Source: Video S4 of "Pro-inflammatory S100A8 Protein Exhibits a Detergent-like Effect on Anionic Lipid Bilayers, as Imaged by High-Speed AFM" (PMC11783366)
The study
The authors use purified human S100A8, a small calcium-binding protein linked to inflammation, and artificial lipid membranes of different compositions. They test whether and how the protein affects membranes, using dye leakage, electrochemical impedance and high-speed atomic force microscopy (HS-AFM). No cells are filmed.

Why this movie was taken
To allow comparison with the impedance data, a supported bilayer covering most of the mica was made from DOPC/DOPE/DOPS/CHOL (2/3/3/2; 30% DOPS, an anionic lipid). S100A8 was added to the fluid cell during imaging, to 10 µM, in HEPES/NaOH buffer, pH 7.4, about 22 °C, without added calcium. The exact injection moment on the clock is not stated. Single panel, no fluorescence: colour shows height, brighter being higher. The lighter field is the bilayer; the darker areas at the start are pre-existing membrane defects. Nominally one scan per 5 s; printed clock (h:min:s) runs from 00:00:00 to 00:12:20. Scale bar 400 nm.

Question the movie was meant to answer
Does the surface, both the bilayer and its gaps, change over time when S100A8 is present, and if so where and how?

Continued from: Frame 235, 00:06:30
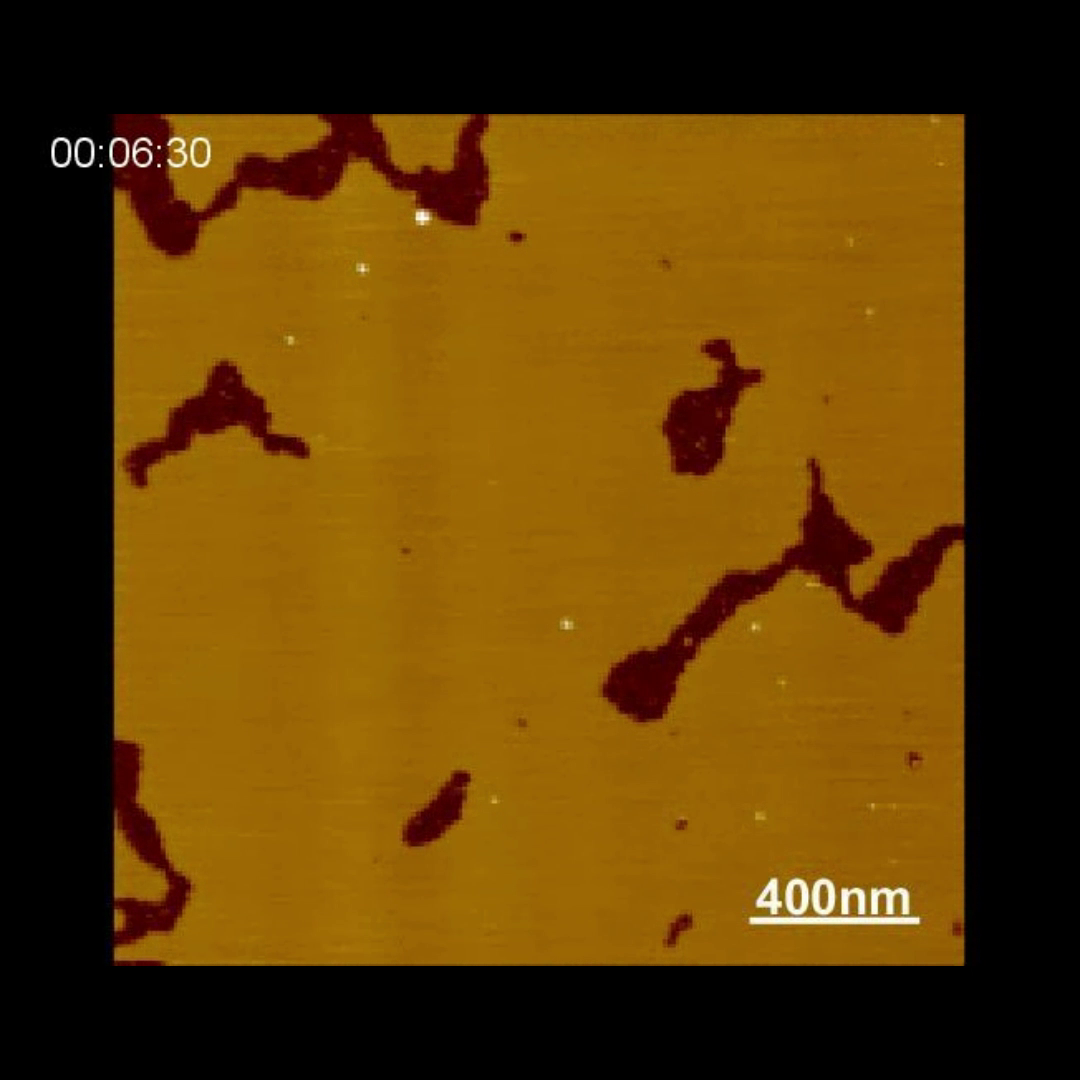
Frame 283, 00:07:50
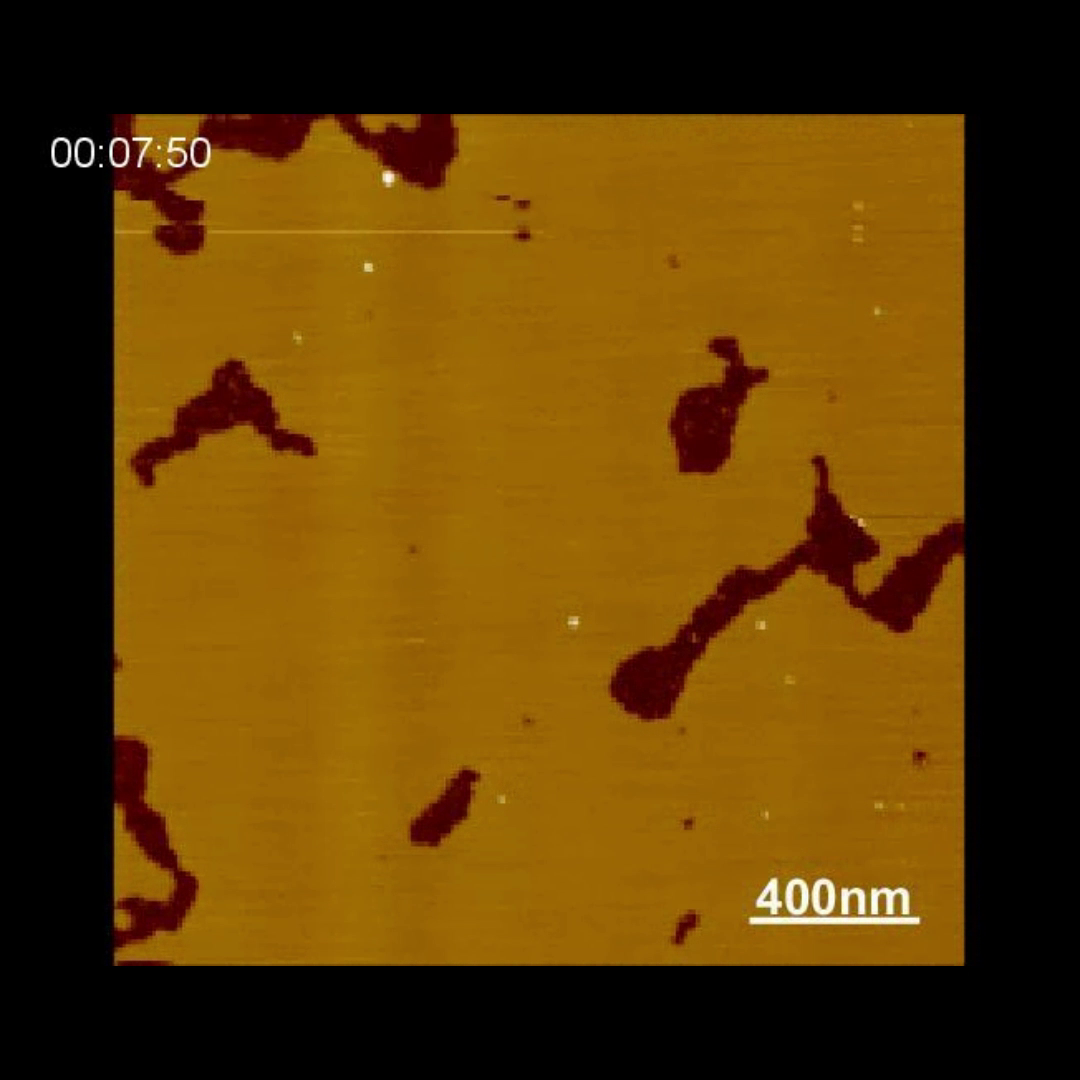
Edge erosion has slowed and probably stopped. The isolated and linked gaps widen until about 00:07:30, reaching about 32% more area than at 00:01:45, and then hold through 00:07:50. The edges have retreated by a median of 9 nm since 00:01:45, but unevenly, from almost nothing to about 20 nm. Such a levelling-off could mean that the easily released edge lipid has gone, that whatever was loosening it is used up or bound elsewhere, or that tip wear has ceased.

The apparent cutting of the uppermost gap in the latest scan is a sudden shift of the scanned area, not membrane closing. A tiny pit and a raised speck at the same level each appear more than once, so the same membrane was traced again. The gaps below keep their shape. The cause of the shift is not reported by the movie.

On the gap floors, spots flicker as before. The peaked gap, which usually carries two or three faint spots, shows several more at 00:07:45 and 00:07:50, and the isolated gap shows a handful. This could be S100A8 adsorbing to mica, but is within reach of the usual fluctuation. Small particles also appear at shifting places along the edge of the linked gap, suggesting loosely held protein or lipid. The intact DOPS-rich surface still shows no coat.

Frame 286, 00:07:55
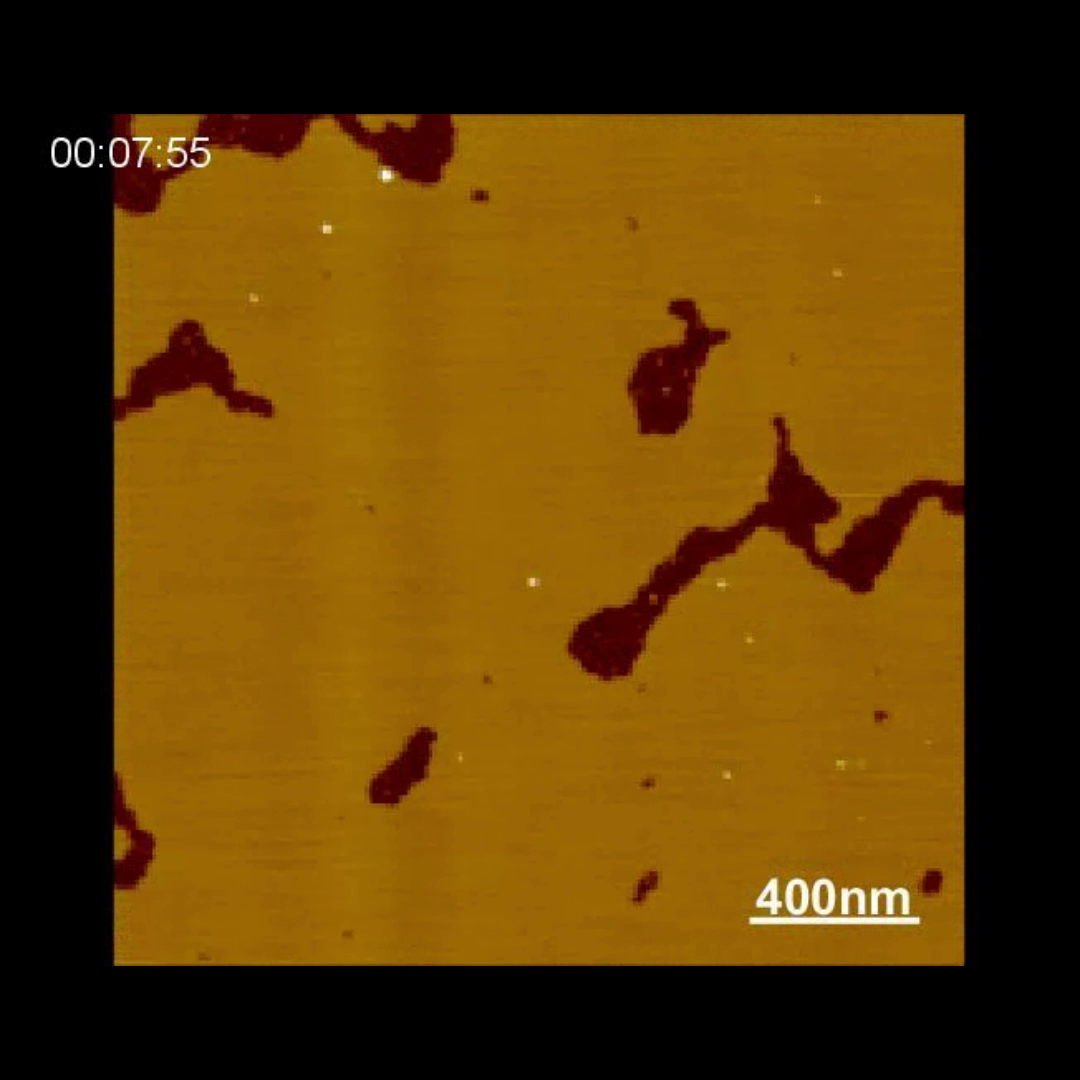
The bilayer came through the disturbance intact. The uppermost gap is continuous again, and the repeated pit and speck have each returned to one, supporting the view that the same membrane was traced more than once. All features have moved together by nearly 100 nm along each scan axis, while the gaps keep their outlines and areas. Such an equal displacement on both axes could be the operator moving the scan window as easily as a jolt, so it says little about when S100A8 was injected. The small gap now in view beyond the lower pits came in with this shift and is not a new hole.

The edges show no further retreat between these two scans, in keeping with the levelling-off before the shift.

On the exposed mica, raised spots still show in the isolated gap, one of them clearer than before, and faintly in the peaked gap. Their numbers remain within the usual flicker, so they are weak evidence for early protein adsorption. The particle in the neck above the rounded lobe stayed put, whereas those on the linked gap's edge are gone, so they were only briefly held. The DOPS-rich surface still lacks a visible coat.

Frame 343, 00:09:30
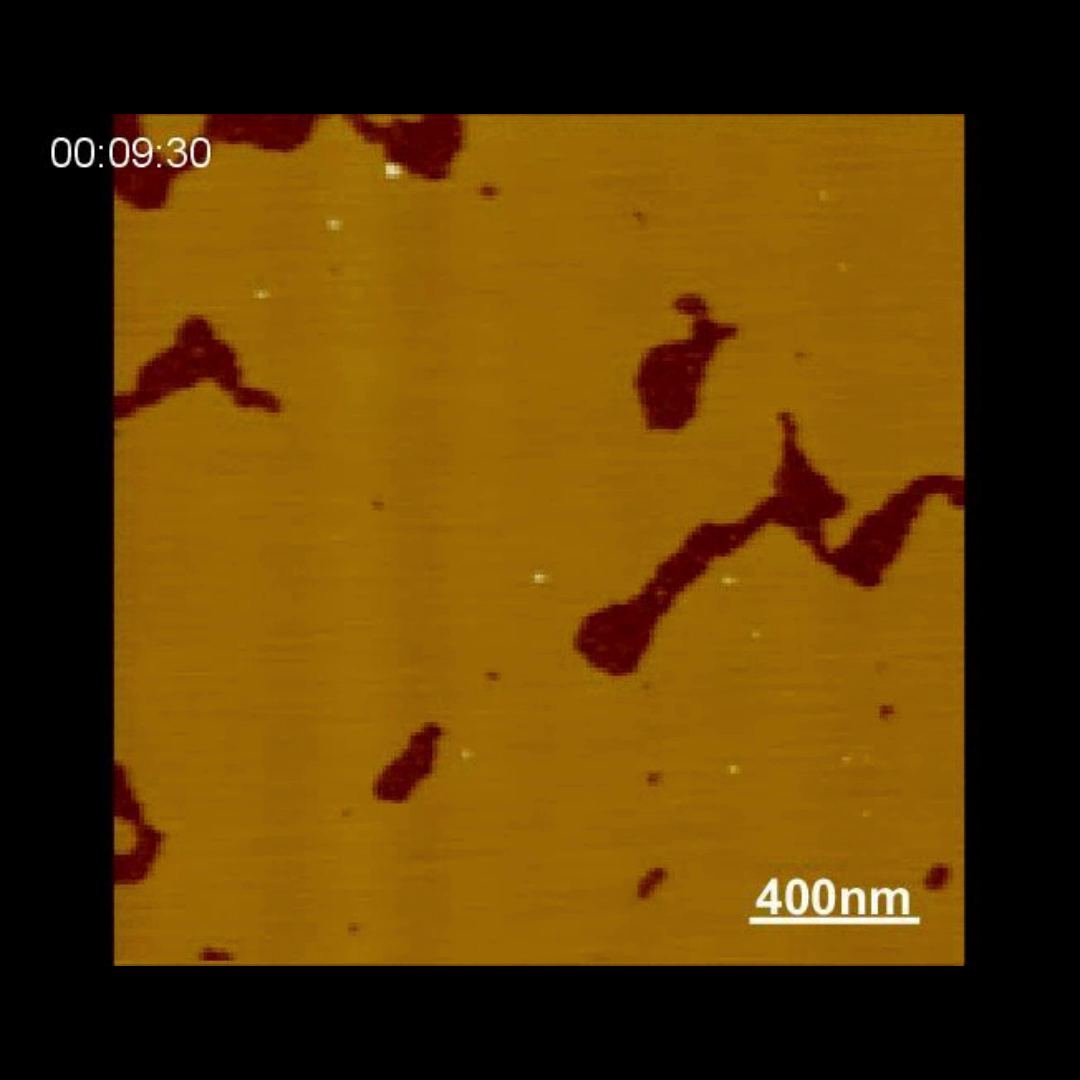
The bilayer edges have stopped retreating, and the exposed mica is slowly gaining height. The gaps keep almost the same area through these 95 s, in contrast to the steady widening before 00:07:30. Meanwhile the floors of all the main gaps creep upward together from about 00:08:40, making the gaps roughly a tenth shallower by 00:09:30. Raised spots also become more frequent in the isolated and peaked gaps around 00:08:45-00:09:00, changing position and number between scans. Weak S100A8 adsorption to mica, mostly too fine to resolve, would explain both; loose lipid or a change in tip tracking late in the interval are alternatives. The particle in the neck above the rounded lobe stays in place, though it is fainter at the end.

At 00:09:30 the neck joining the hooked tip of the isolated gap to its body looks bridged by raised material. It was open through 00:09:10, so this could be the start of lipid or protein sealing a narrow gap. Every edge is softer and the specks dimmer in this scan, however, so poorer tip tracking could also mask so narrow a channel. The DOPS-rich surface gains no coat or new large holes.

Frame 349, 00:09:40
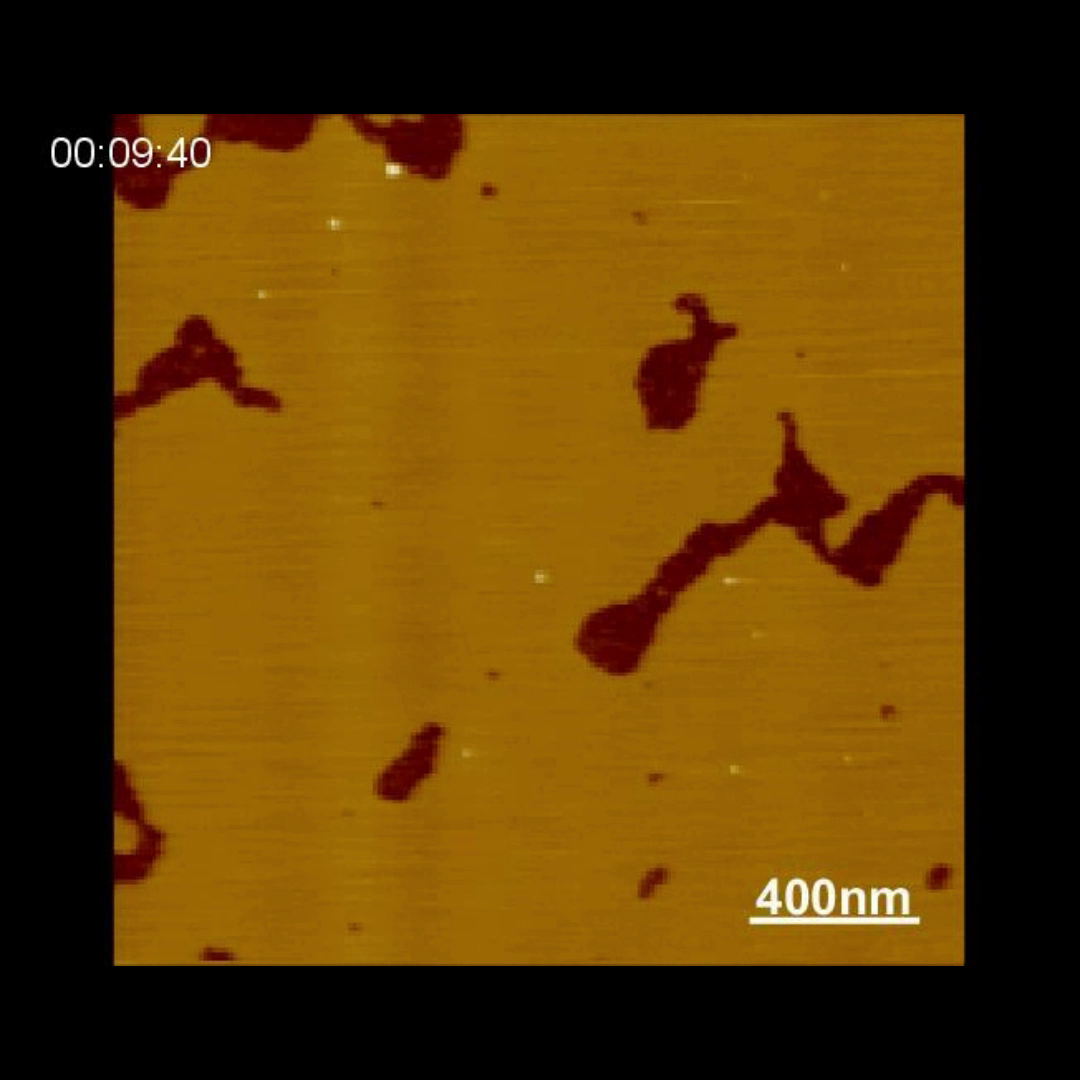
The membrane did not seal. The neck joining the hooked tip of the isolated gap to its body is open again at 00:09:40, so the bridge suggested at 00:09:30 was either poor tip tracking or material that left within about 10 s. Edges and specks are about as soft and dim in this scan as at 00:09:30, so sharper tracking alone does not account for the reopening and brief, loosely held material stays possible. The bilayer otherwise keeps its outlines, and the anchored specks hold their places.

Faint streaks along the fast-scan direction appear over the bilayer at 00:09:35 and are more widespread at 00:09:40. Weakly bound S100A8 or lipid moving faster than the scan could leave such traces on the DOPS-rich surface, but unstable tip feedback would too, so they are not evidence of binding.

On the mica, the slight rise of the gap floors is held but does not grow over these 10 s. The particle in the neck above the rounded lobe persists and small spots in the isolated and peaked gaps still flicker.

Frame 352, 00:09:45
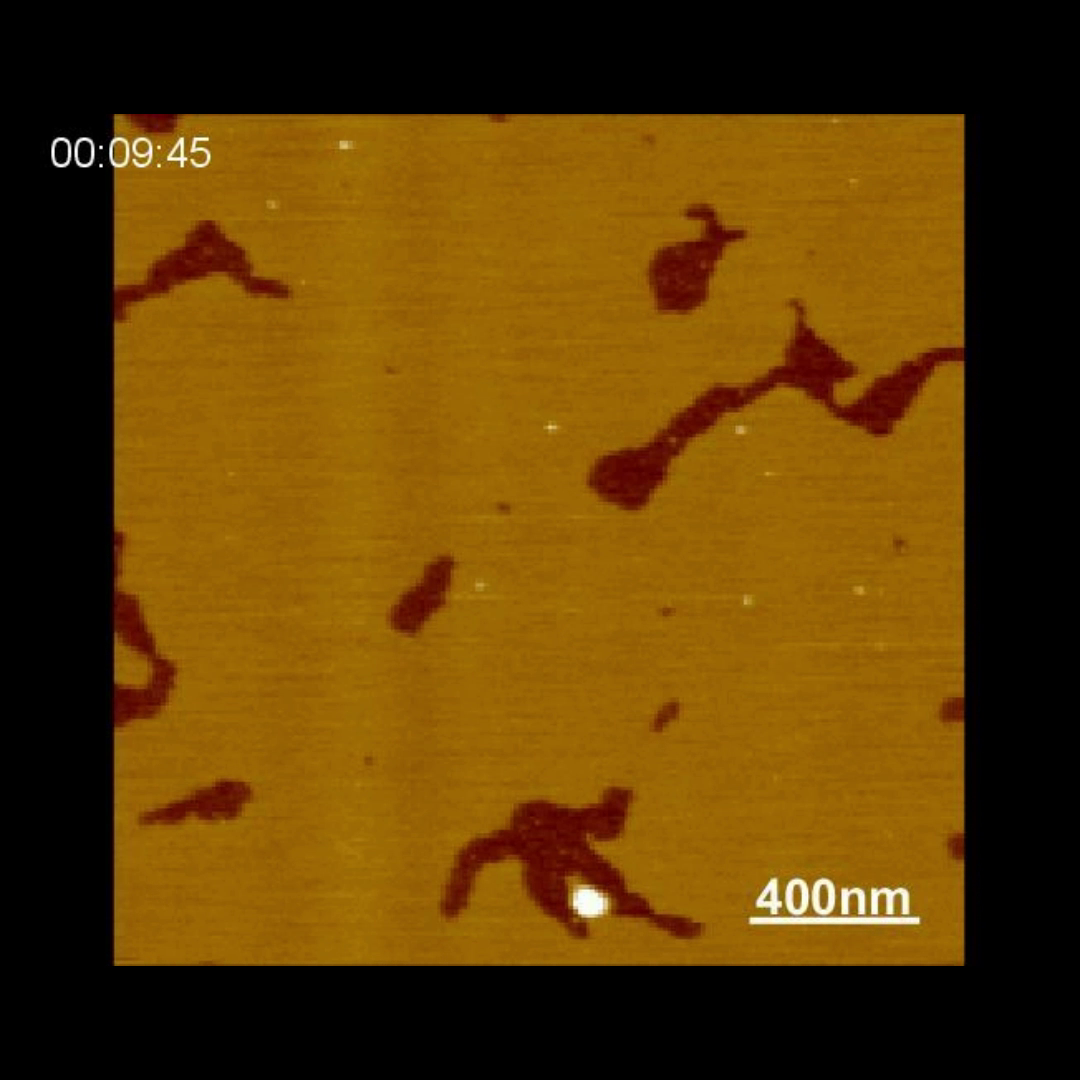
The gap floors step upward within one scan, while the bilayer is moved as a whole rather than remodelled. In every gap the floor now lies about a fifth closer to the membrane surface than 5 s earlier. Specks on the bilayer stand about as tall above it as before, so the colour scale has not simply been stretched by the tall particle. S100A8 at 10 µM could cover mica this quickly if it sticks well. The step coincides with the displacement, however, so a change in tip force or re-engagement of the tip is an equally good explanation.

The scan runs from the branched gap toward the uppermost one, as matching with the neighbouring scans shows. The sample is therefore already displaced by about 400 nm when the scan starts and relaxes to about 190 nm by its end. This shortens the traced gaps; it is not membrane closing. Injection could cause such a jolt, but in the companion movies the clock starts at an injection-like disturbance, so S100A8 may already have been present here for minutes.

The branched gap has re-entered from outside the field; part of it was in view in the first scan. The tall particle beside it, roughly 90 nm across, may be an unruptured vesicle or an aggregate; its arrival was not seen. The DOPS-rich surface shows no coat.

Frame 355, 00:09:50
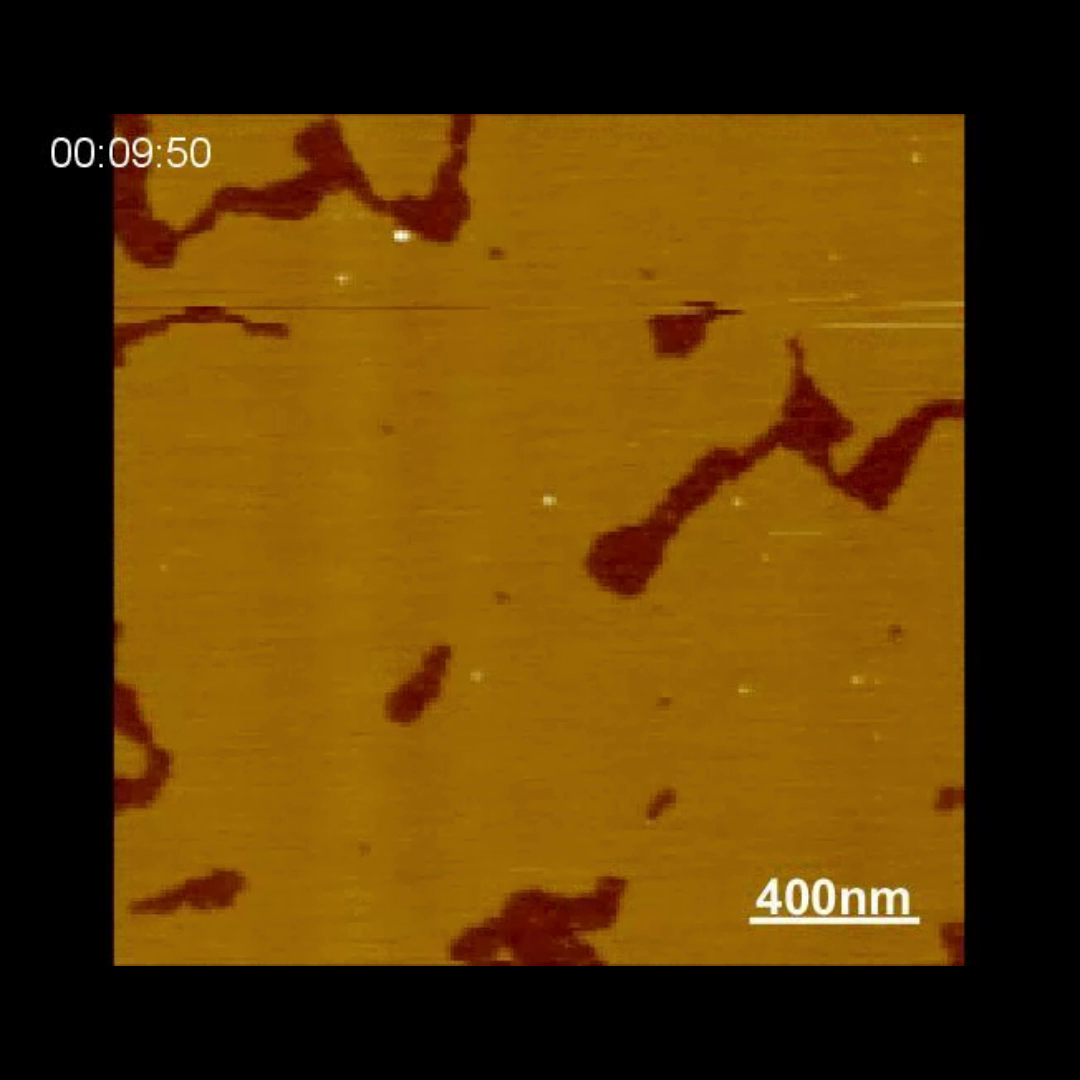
The raised gap floors persist in this scan, so the step at 00:09:45 was not a one-scan flicker. The floors lie as high as 5 s ago in all gaps traced, though they look smoother. This fits a fine layer settling on mica, or a lasting change in how hard the tip presses.

The bilayer is still being displaced under the tip without breaking or sealing. The first part of the scan, from the branched gap up to the linked gap, shows the same 190 nm offset with which the last scan ended. Late in the scan the sample then jumps by roughly 330 nm the other way. That jump skips a strip of membrane, so the missing peak of the peaked gap and much of the isolated gap were not traced; they have not closed. The lobed outline at the border is part of the branched gap seen 5 s ago, and the tall particle has moved out of view, so its fate is unknown.

Two consecutive displacements make a disturbance of the fluid cell or stage likely; the movie does not report its cause. Brief streaks near the jump suggest tip instability. The DOPS-rich surface shows no coat.

